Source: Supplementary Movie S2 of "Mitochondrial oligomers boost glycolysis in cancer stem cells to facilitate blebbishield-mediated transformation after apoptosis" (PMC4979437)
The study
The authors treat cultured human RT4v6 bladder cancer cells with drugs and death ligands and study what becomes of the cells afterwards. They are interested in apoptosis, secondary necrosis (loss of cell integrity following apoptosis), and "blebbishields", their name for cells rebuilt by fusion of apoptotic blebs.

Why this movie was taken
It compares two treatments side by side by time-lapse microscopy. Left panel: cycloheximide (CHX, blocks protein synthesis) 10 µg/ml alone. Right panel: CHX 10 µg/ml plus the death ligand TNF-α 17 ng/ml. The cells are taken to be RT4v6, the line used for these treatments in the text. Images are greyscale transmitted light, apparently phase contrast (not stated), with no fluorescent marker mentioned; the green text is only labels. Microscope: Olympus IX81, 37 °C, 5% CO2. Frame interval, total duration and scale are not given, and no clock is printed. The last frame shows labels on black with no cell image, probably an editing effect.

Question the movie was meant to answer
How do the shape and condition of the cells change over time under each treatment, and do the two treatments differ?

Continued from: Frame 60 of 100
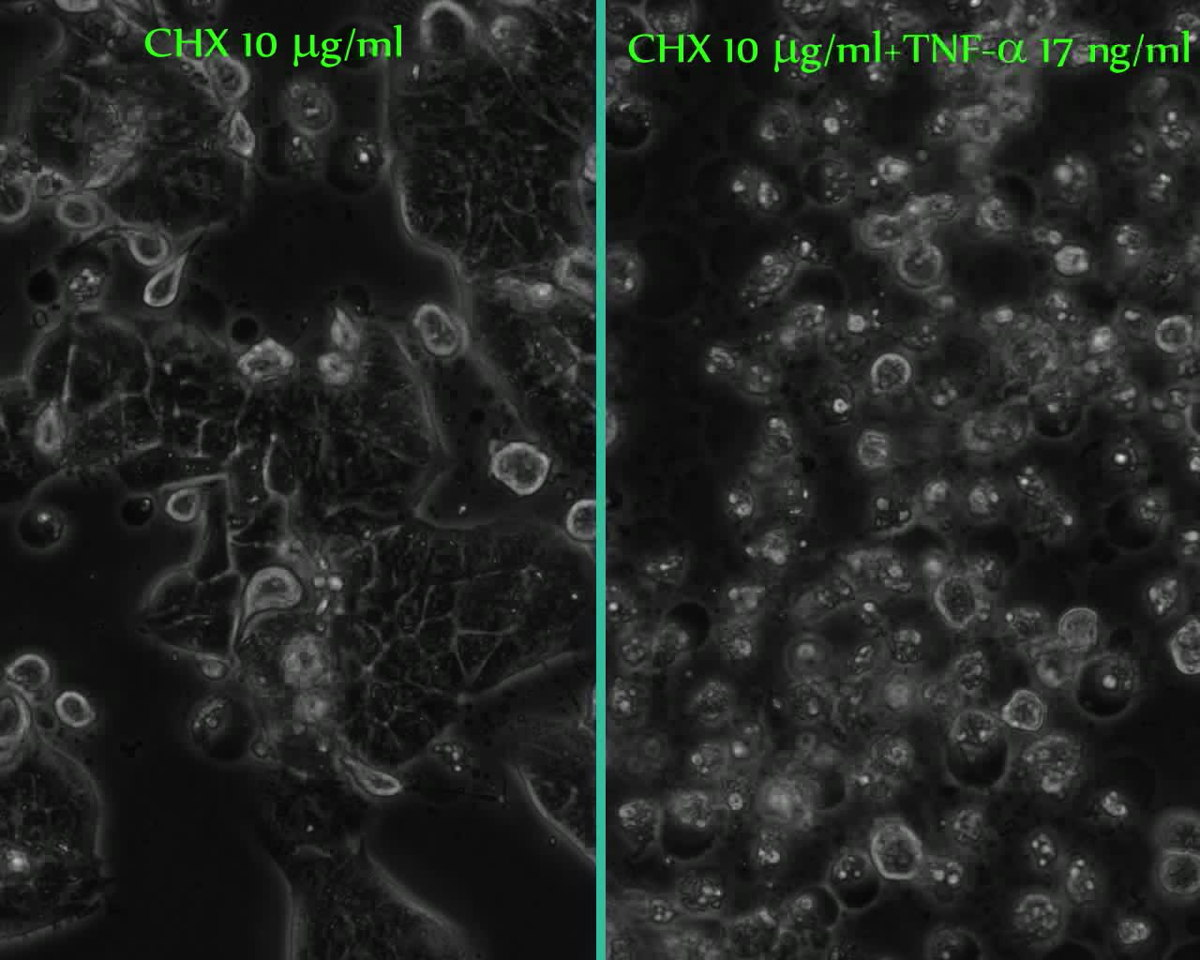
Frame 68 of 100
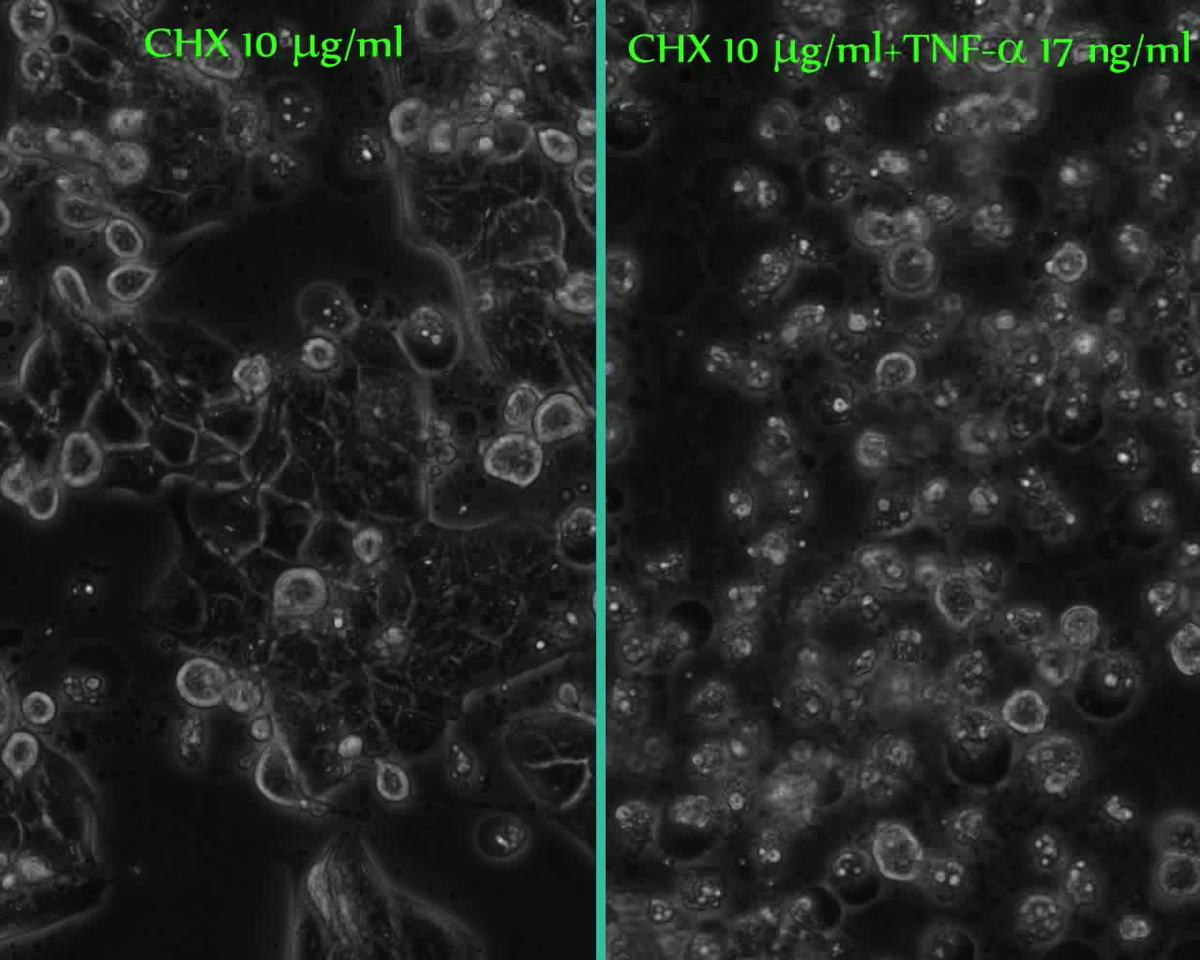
Under cycloheximide alone, death now reaches deeper into the RT4v6 islands, and the two stages overlap: new cells enter probable apoptosis while earlier ones lose integrity. A cell at one island edge blebs and rounds into smooth-rimmed bodies within a few frames, and a cluster of rounded, blebbing cells appears late in an island whose centre had stayed flat. The narrow bridge to the lower sheet parts and its stump bunches into bright folds, probably from contraction after its attachments fail. Elsewhere, borders sharpen into a bright network, so neighbours still seem joined while cells draw back or thin.

The former angular body, now oval, dims and swells around a few dense granules within about three frames; a nearby tapered cell fades to a pale ghost. Its blebbing, long smooth phase, two-lobed phase and merging therefore ended in probable secondary necrosis, not recovery. The polygonal body that began as the dumbbell keeps its rim.

With TNF-α, the population is nearly static. One small body becomes lobed, then round-rimmed; late blebbing or swelling could explain this, but it does not demonstrate fusion or survival.

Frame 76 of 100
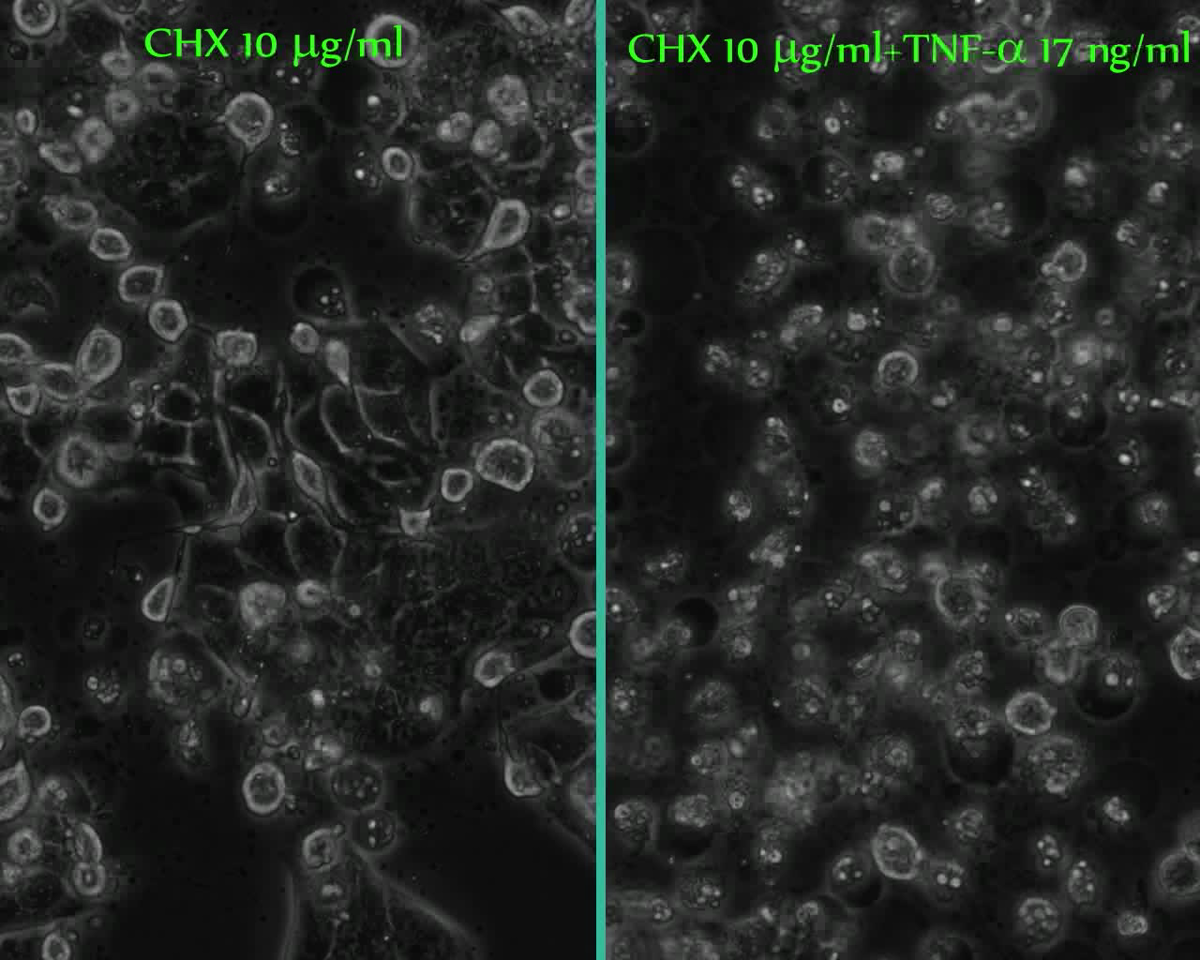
Cycloheximide alone now takes the RT4v6 sheet apart as an epithelium. Margin cells of the central island go down in quick succession, which suggests that each contracting cell strips anchorage from its neighbours, although they may simply share a lowered survival threshold. At the upper edge, cells break into beaded blebs and soon stand as smooth ovals joined by thin threads. At the lower edge, another blebs and soon becomes a teardrop on a long tail. Such rapid smoothing fits bleb retraction or fusion, while the tails show that adhesion outlasts cell shape. Inside the island, borders stretch into long parallel lines and gaps open, probably as contracting cells pull through remaining junctions.

Integrity loss keeps pace: one bright-rimmed body swells, then abruptly pales around a few granules and becomes ragged, with no recovery. The folded bridge stump breaks down into rounded bodies and ghosts.

With TNF-α, the remains hardly change, so that population seems to have reached its endpoint, which the cycloheximide cells are now approaching.

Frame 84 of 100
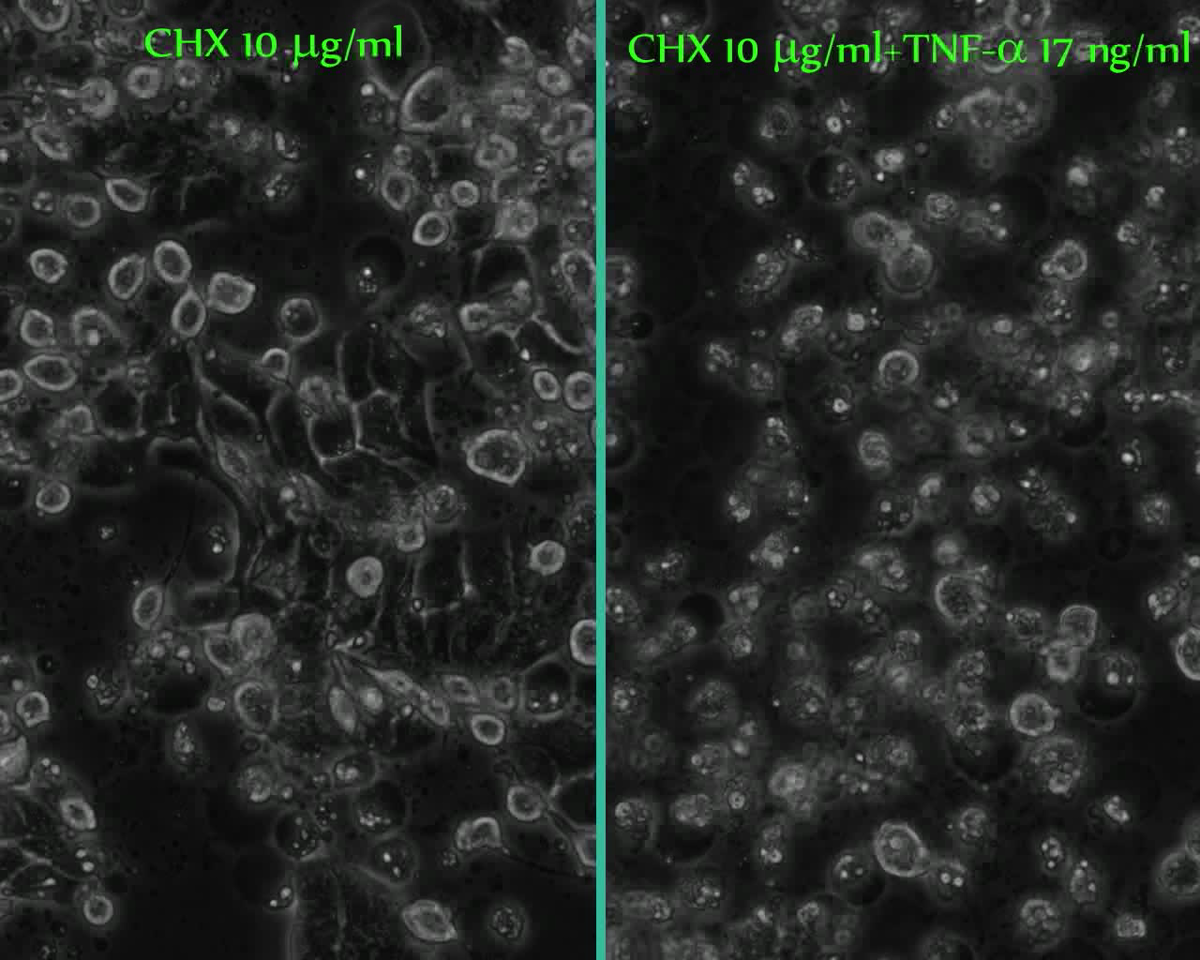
Under cycloheximide alone, the RT4v6 island now fails as a mechanical unit as well as cell by cell. Partway through, its lower-left side lets go of the dish and draws back to a smooth, curved margin, leaving bare substrate and a thread to a tapered cell. A whole margin recoiling together suggests that tension still passes through surviving junctions while attachment below gives way.

The lower sheet, flat and granular before, then develops sharp, stretched borders, and its lower edge soon bunches into spindle-shaped and rounded cells. This is probably contraction and partial detachment, though which of these cells are already apoptotic is unclear.

Loss of integrity continues: a bright-rimmed body at the upper margin holds its shape, then dims late around a few granules, consistent with leakage. The large, angular, bright-rimmed body beside the island is the former dumbbell, one of the first cells here to bleb. It stays intact while later bodies around it leak, so age since blebbing does not by itself set when the membrane fails. It has not respread, and persistence does not show survival.

With TNF-α, the remains barely change, supporting a terminal state.

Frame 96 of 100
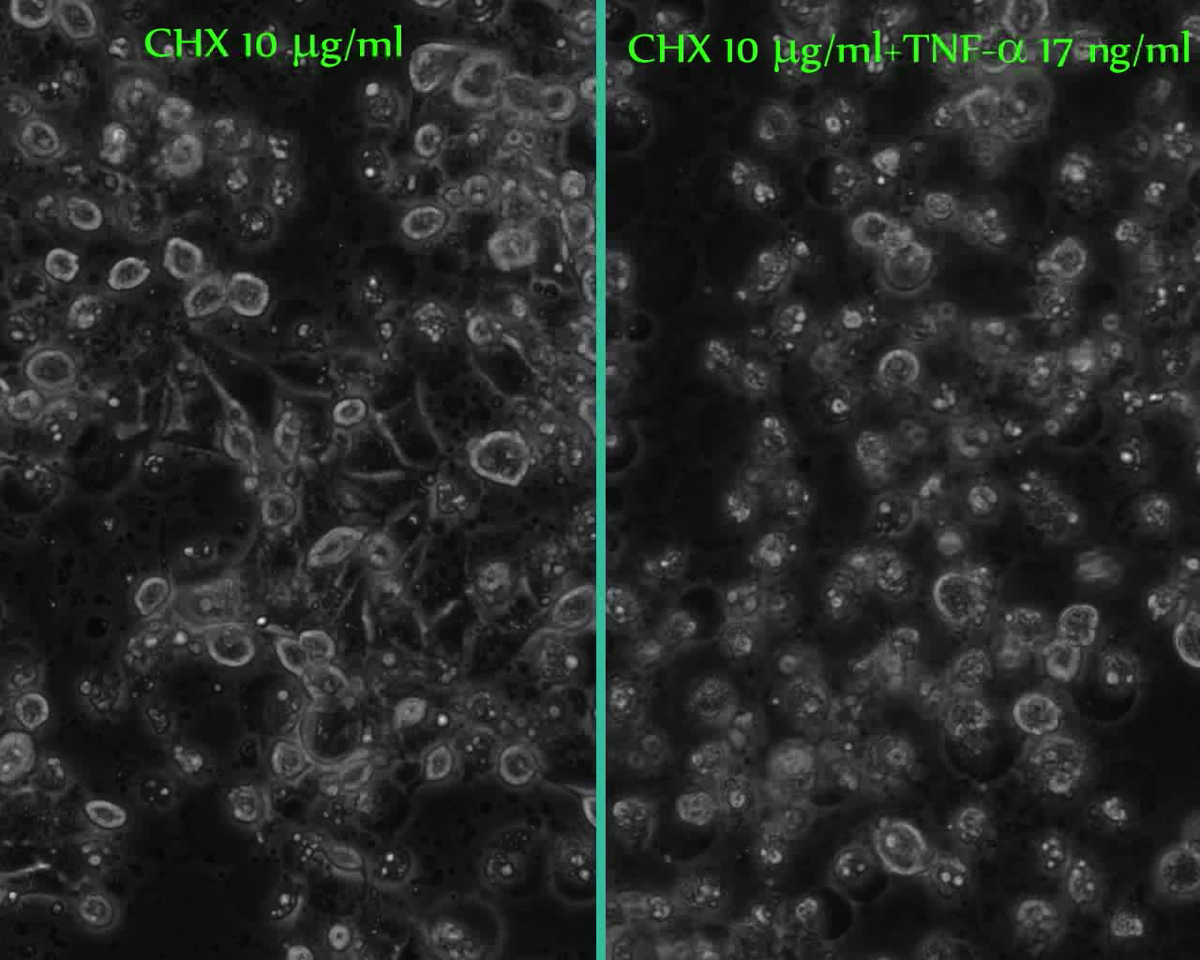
Under cycloheximide alone, the last connected part of the RT4v6 island now comes apart, as junctions and attachment to the dish fail together. The stretched network of borders breaks into isolated straight struts and triangles, suggesting tension on the remaining junctions or cell processes until neighbours let go. Cells drop out as spindles and smooth ovals, and the recoiled margin loses its clear outline. At the lower edge, bunched cells turn granular and blebbed, then several rounded bodies stand in a chain.

The path from rounding to leakage can be short: one cell in the lower sheet becomes a bright-rimmed oval, then within a few frames dims to a granular remnant, probably secondary necrosis. Timing still varies, since the large angular body keeps its rim. I see no respreading or clear bleb fusion.

With TNF-α, the remains barely change. Cycloheximide alone is thus reaching similar terminal forms, but later and more gradually, consistent with TNF-α accelerating and synchronising death.

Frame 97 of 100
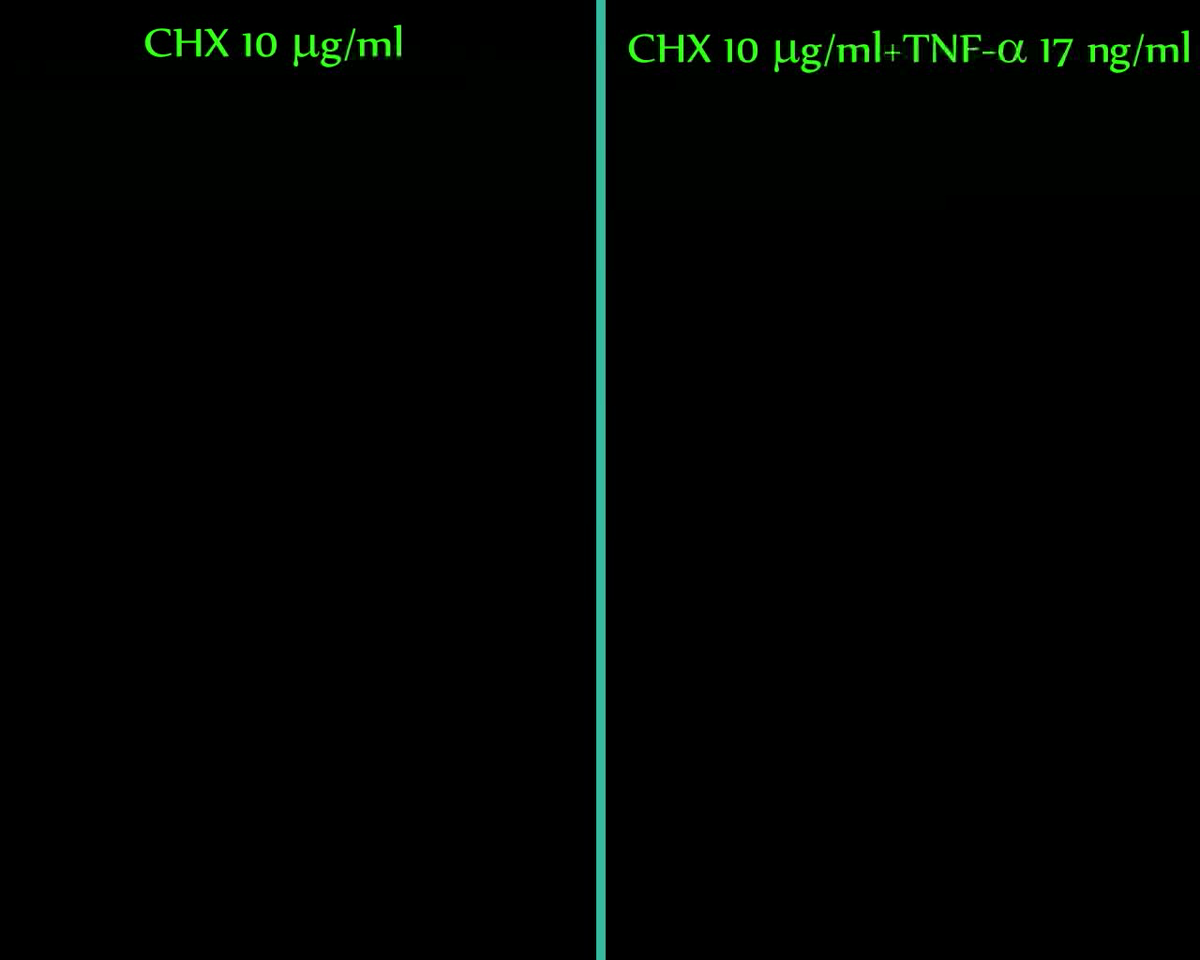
The RT4v6 cells leave the record here. Both panels go black at once, which is almost certainly an editing effect, so it says nothing about lysis or detachment.

The last visible state therefore has to stand as the outcome. With TNF-α, the population had already collapsed into granular remnants and ghosts, with only a few rims intact, consistent with apoptosis followed by secondary necrosis. Under cycloheximide alone, death was still unfinished: sharp-rimmed ovals, the large angular body and a few straight struts of the former island remained among leaky-looking remnants. The two treatments thus differ mainly in timing and synchrony, probably because TNF-α supplies a direct caspase-8 signal while cycloheximide alone waits for survival proteins to decay.

The fate of those last intact bodies is unknown. The large angular body had kept its rim since it blebbed early in the movie, but another that smoothed and merged its lobes later leaked. No blebbed body was seen to respread, and no clear reassembly from separate blebs was seen. Without a membrane dye or caspase reporter, neither recovery nor the exact death route can be settled.

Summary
RT4v6 cells begin as cohesive islands held by junctions and attachment to the dish (frame 1). TNF-α probably activates caspase-8 while cycloheximide prevents replacement of short-lived protectors such as cFLIP, which falls under cycloheximide in other cancer cells (PMC3281420). With both, death starts in scattered patches by frame 7. By frame 13 nearly all cells have blebbed, contracted and separated into rounded, bright-rimmed bodies. By frame 25 many have become pale ghosts or dark balloons around dense granules, consistent with secondary necrosis. This is nearly complete by frame 48, and the remains then change little.

With cycloheximide alone, islands stay largely intact to about frame 36. Rounded cells flatten back into the sheet early on, sheets still advance, and probable deaths are sporadic. Deaths become more frequent by frame 48 and spread by frame 60. The sheet tears apart between frames 68 and 96, as cells contract on tails, bleb, round up and in some cases leak. Loss of survival proteins probably explains this slower course. The panels are black by frame 97, an editing effect; no real-time interval is given.

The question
The movie answers clearly for shape: both treatments turn flat, cohesive cells into separate rounded bodies and then, in many cases, leaky-looking remnants, but on different schedules. With TNF-α, bright-rim material peaks at about 10% of the area around frames 13–15, falls to about 7% at frame 25 and below 4% by frame 45, then stays level. With cycloheximide alone, it is near 1% at frame 45, reaches about 5% around frame 85 and dips to 4% by frame 96, with intact bodies remaining.

It answers only partly for condition. No dye or caspase reporter confirms apoptosis, leakage or survival, and no untreated or TNF-α-only panel is shown. The paper's Movie S1 gives indirect support: TNF-α with a Smac mimetic also breaks up epithelial islands of similar appearance, and the caspase inhibitor DEVD-fmk delays this without preventing later rounding. Blebbishields were made from RT4v6 cells with that other combination in earlier work (PMC4876976). Here no clear reassembly from separate blebs, and no respreading of a blebbed body, was seen.

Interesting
1. Under TNF-α, cells round up almost together by frame 13 but lose their rims over a much longer, scattered period (to about frame 48), although single bodies can fail between consecutive frames (19–20, 44–45). Membrane failure may therefore have its own control, such as ATP reserve or NINJ1, which cell swelling can cluster in other cells (PMC10657445); gasdermin E is not always needed (PMC12697764). The scatter is well supported; the cause is a guess. Track single cells with a caspase-3 reporter and a membrane-impermeant dye, with and without knockout of each protein.

2. Under cycloheximide alone, the first probable deaths arise both inside islands and at margins, and bodies from the interior seem to be extruded to the edge (frames 10–22 and 28–35). The later wave runs largely along margins (frames 53–76), and one margin recoils as a unit by frame 84. Lost anchorage or transmitted tension may spread death. Confidence is moderate for the pattern, low for the cause. Compare confined and free-edged islands, lower myosin activity, and map caspase timing.

3. Smoothing after blebbing does not predict fate. One body blebs at frame 40, is smooth at 41, becomes two-lobed (51–56), merges into an oval by 60 and is a ghost by about 64. Another blebs at frames 17–18, smooths by 19 and keeps its rim to frame 96 without respreading. A large body under TNF-α, smooth at first and later lobed, fails at frame 45. Confidence is high for these histories, low for what they mean. Follow membrane-labelled bodies with a viability dye through drug washout.

